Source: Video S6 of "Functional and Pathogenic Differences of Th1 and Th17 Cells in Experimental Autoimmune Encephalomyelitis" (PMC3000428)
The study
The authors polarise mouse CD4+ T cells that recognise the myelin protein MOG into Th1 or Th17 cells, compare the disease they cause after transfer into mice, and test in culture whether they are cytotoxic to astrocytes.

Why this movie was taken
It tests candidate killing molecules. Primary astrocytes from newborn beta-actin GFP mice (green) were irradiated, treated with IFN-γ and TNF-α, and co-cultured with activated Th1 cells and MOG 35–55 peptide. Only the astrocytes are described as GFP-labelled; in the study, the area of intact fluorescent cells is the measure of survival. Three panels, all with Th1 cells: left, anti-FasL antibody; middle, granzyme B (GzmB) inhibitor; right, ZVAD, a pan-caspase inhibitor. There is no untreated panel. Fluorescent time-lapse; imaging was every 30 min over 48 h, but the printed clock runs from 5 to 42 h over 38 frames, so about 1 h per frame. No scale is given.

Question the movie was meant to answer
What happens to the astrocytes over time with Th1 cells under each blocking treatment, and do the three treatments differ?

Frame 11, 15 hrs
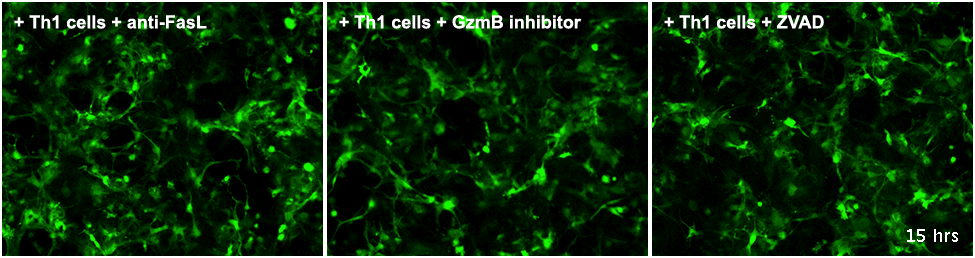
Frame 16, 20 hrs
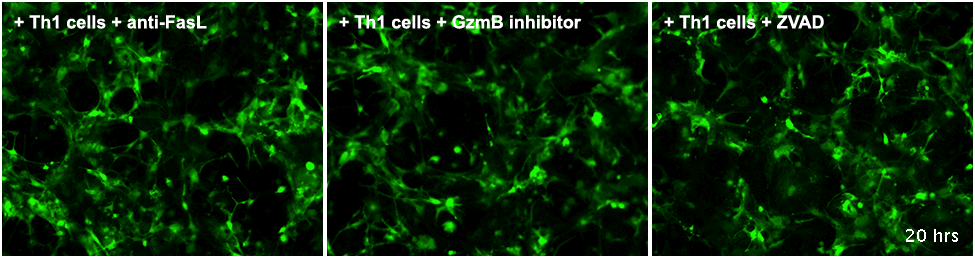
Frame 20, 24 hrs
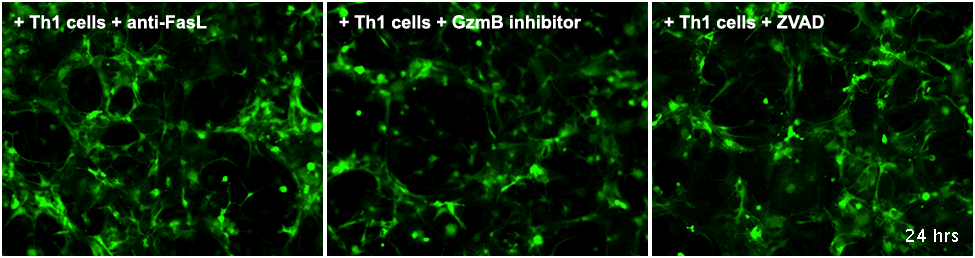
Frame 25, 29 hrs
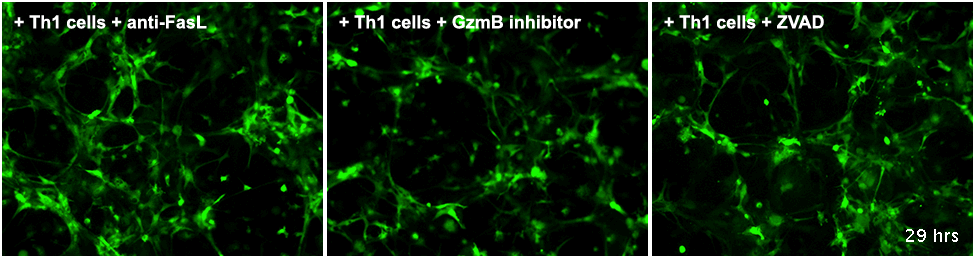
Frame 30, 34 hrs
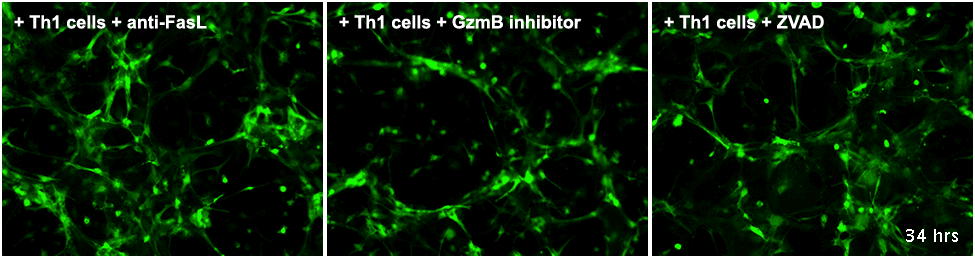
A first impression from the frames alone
Th1-exposed astrocytes turn from a sheet into rounded gaps bounded by cables, so GFP area falls largely by retraction of living cells. Faint spread cytoplasm withdraws into bright, smooth-rimmed strands, and many cells keep their GFP to the end. A late fan-shaped cell under ZVAD narrows and brightens as its neighbour's cytoplasm withdraws. Per the notes, astrocytes without T cells keep 94-108% of their area. The study reads intact fluorescent area as survival, so a T-cell-driven contractile or de-adhesion response could be counted as killing. It would also be insensitive to FasL, granzyme B or caspase blockade, as seen here. That the cause is contraction or lost adhesion is inference.

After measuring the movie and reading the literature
Attacked astrocyte sheets open into holes and cables
When Th1 immune cells are added to a layer of mouse astrocytes, the layer opens into rounded holes edged by cables of cells; some of the lost area is cells pulling in, but most of it comes with lost green signal, so retraction alone does not explain the fall, and no test of death or of force was made.

First, the limits. Whether cells in the shrinking sheet live or die needs a death dye and a nuclear count, and whether they contract needs a myosin inhibitor. None exists here. The one available test, summed GFP against area, went mostly against the reader's claim that area falls largely by retraction.

The observation itself is sound. Holes bounded by cables form in 8 of 8 Th1 panels with astrocytes across S2-S6 and in 0 of 7 panels without Th1 cells. In S6 the open fraction of the field grows three- to fourfold and the largest gap 5- to 15-fold. The roundness is judged by eye, since measured solidity does not separate Th1 from control gaps. Rim motion away from gaps exceeds all control panels under anti-FasL and GzmB inhibitor but not under ZVAD. In the one fibroblast Th1 panel (S7), cells round up and disappear singly, without cables.

Retraction does contribute. In 2 of 4 windows chosen by eye, the ZVAD fan and the FasL upper-left cables, area fell 12% while GFP held within noise. But over whole S6 fields GFP fell 35-47% and area 41-58%, and only 9 of 120 tiles in five Th1 panels kept their GFP while losing area. Astrocytes-only panels held their GFP in 4 of 4 cases, so bleaching is not the reason. Squaring the intensity, to allow for unknown display gamma, reduces the GFP fall to 26-35%.

Order is suggested, not settled. In three windows that can be followed, a phase in which area outpaced GFP was followed by one in which they fell together or GFP fell faster; in S2 the cables then broke into round bodies. Against this, early FasL and ZVAD frames lost GFP along with area, and GFP lost from new gaps was mostly not recovered beside them. Lysis followed by recoil of survivors therefore remains a serious rival.

The paper calls the outcome cytolysis and labels area as surviving cells; Fig 7B pictures the networks without comment in the passages read. T-cell-driven astrocyte process retraction is known in rat brain, and contractile hole opening in smooth-muscle sheets. What remains is a description of this form in Th1-treated astrocyte sheets, and a modest caution that area by itself mixes shape change with loss.

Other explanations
1. Death first: spread cells are lysed and the survivors recoil and round off the holes. For: GFP not recovered beside gaps; early GFP loss with area in FasL and ZVAD; S2 holes open within 1-2 hourly frames. Against: 2 of 4 windows with area loss and no GFP loss, within noise. Untested: death dye. About 0.3; it can overlap with the mixture and is not excluded.
2. Pure retraction of living cells without loss. For: blob counts fall less than area (198 to 153, 126 to 125, 153 to 112), an unvalidated count. Against: GFP loss of 35-47% in S6; S2 Th1 blobs 132 to 63 and fragmentation. About 0.05.
3. Display or focus artefact as main cause. For: pixels at zero rise 0.10 to 0.43 and 0.11... 0.59 in FasL and GzmB; the GzmB cluster at frames 16-18 blurs; GFP wobble about 10%. Against: summed GFP holds at 0.95-1.08 in 4 of 4 astrocytes-only panels, and gaps have moving rims in FasL and GzmB. About 0.05.

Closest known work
Nearest for the cells: PMC2496894 (opened, passages): T cells make virally infected rat-brain astrocytes unipolar, other processes apparently retracted, no active caspase-3 in GFAP cells. Same: T-cell-driven astrocyte shape change without that death marker. Differs: single cells, CD8 and allogeneic settings, no sheet holes.
Nearest for the form: PMC10008632 (opened, passages): contractile smooth-muscle sheets open holes and dewet; blebbistatin delays or blocks it. Differs: no T cells, spontaneous, force tested.
PMC3000428 (source, opened): the same cultures, network pictured in Fig 7B, called lysis.
PMC5644084 (opened, word search only): Th1 and Th17 effectors on mouse astrocytes; the passages returned show no retraction.
PMC3639405 (title and opening only): review of astrocyte-T cell microanatomy.
Left as new: only the description that Th1-exposed astrocyte sheets open as holes and cables, and the GFP-against-area comparison.

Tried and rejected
Mass balance around new gaps: annulus gain over loss ranged from -0.72 to 0.59 in the intervals printed; positive in S2 for single gaps only, 0.39 for FasL frames 20-29, 0.59 for ZVAD frames 11-20; annulus cells are also being lost and the printout was cut, so inconclusive. First flow script gave no output, replaced by a check. Gap solidity does not separate Th1 from control panels and was dropped as evidence. Blob counting not validated. Differences between blockers not judged: one field each, no untreated panel in S6. Bleaching rejected on astrocytes-only panels. Two further searches found nothing closer; searches reach open papers only.

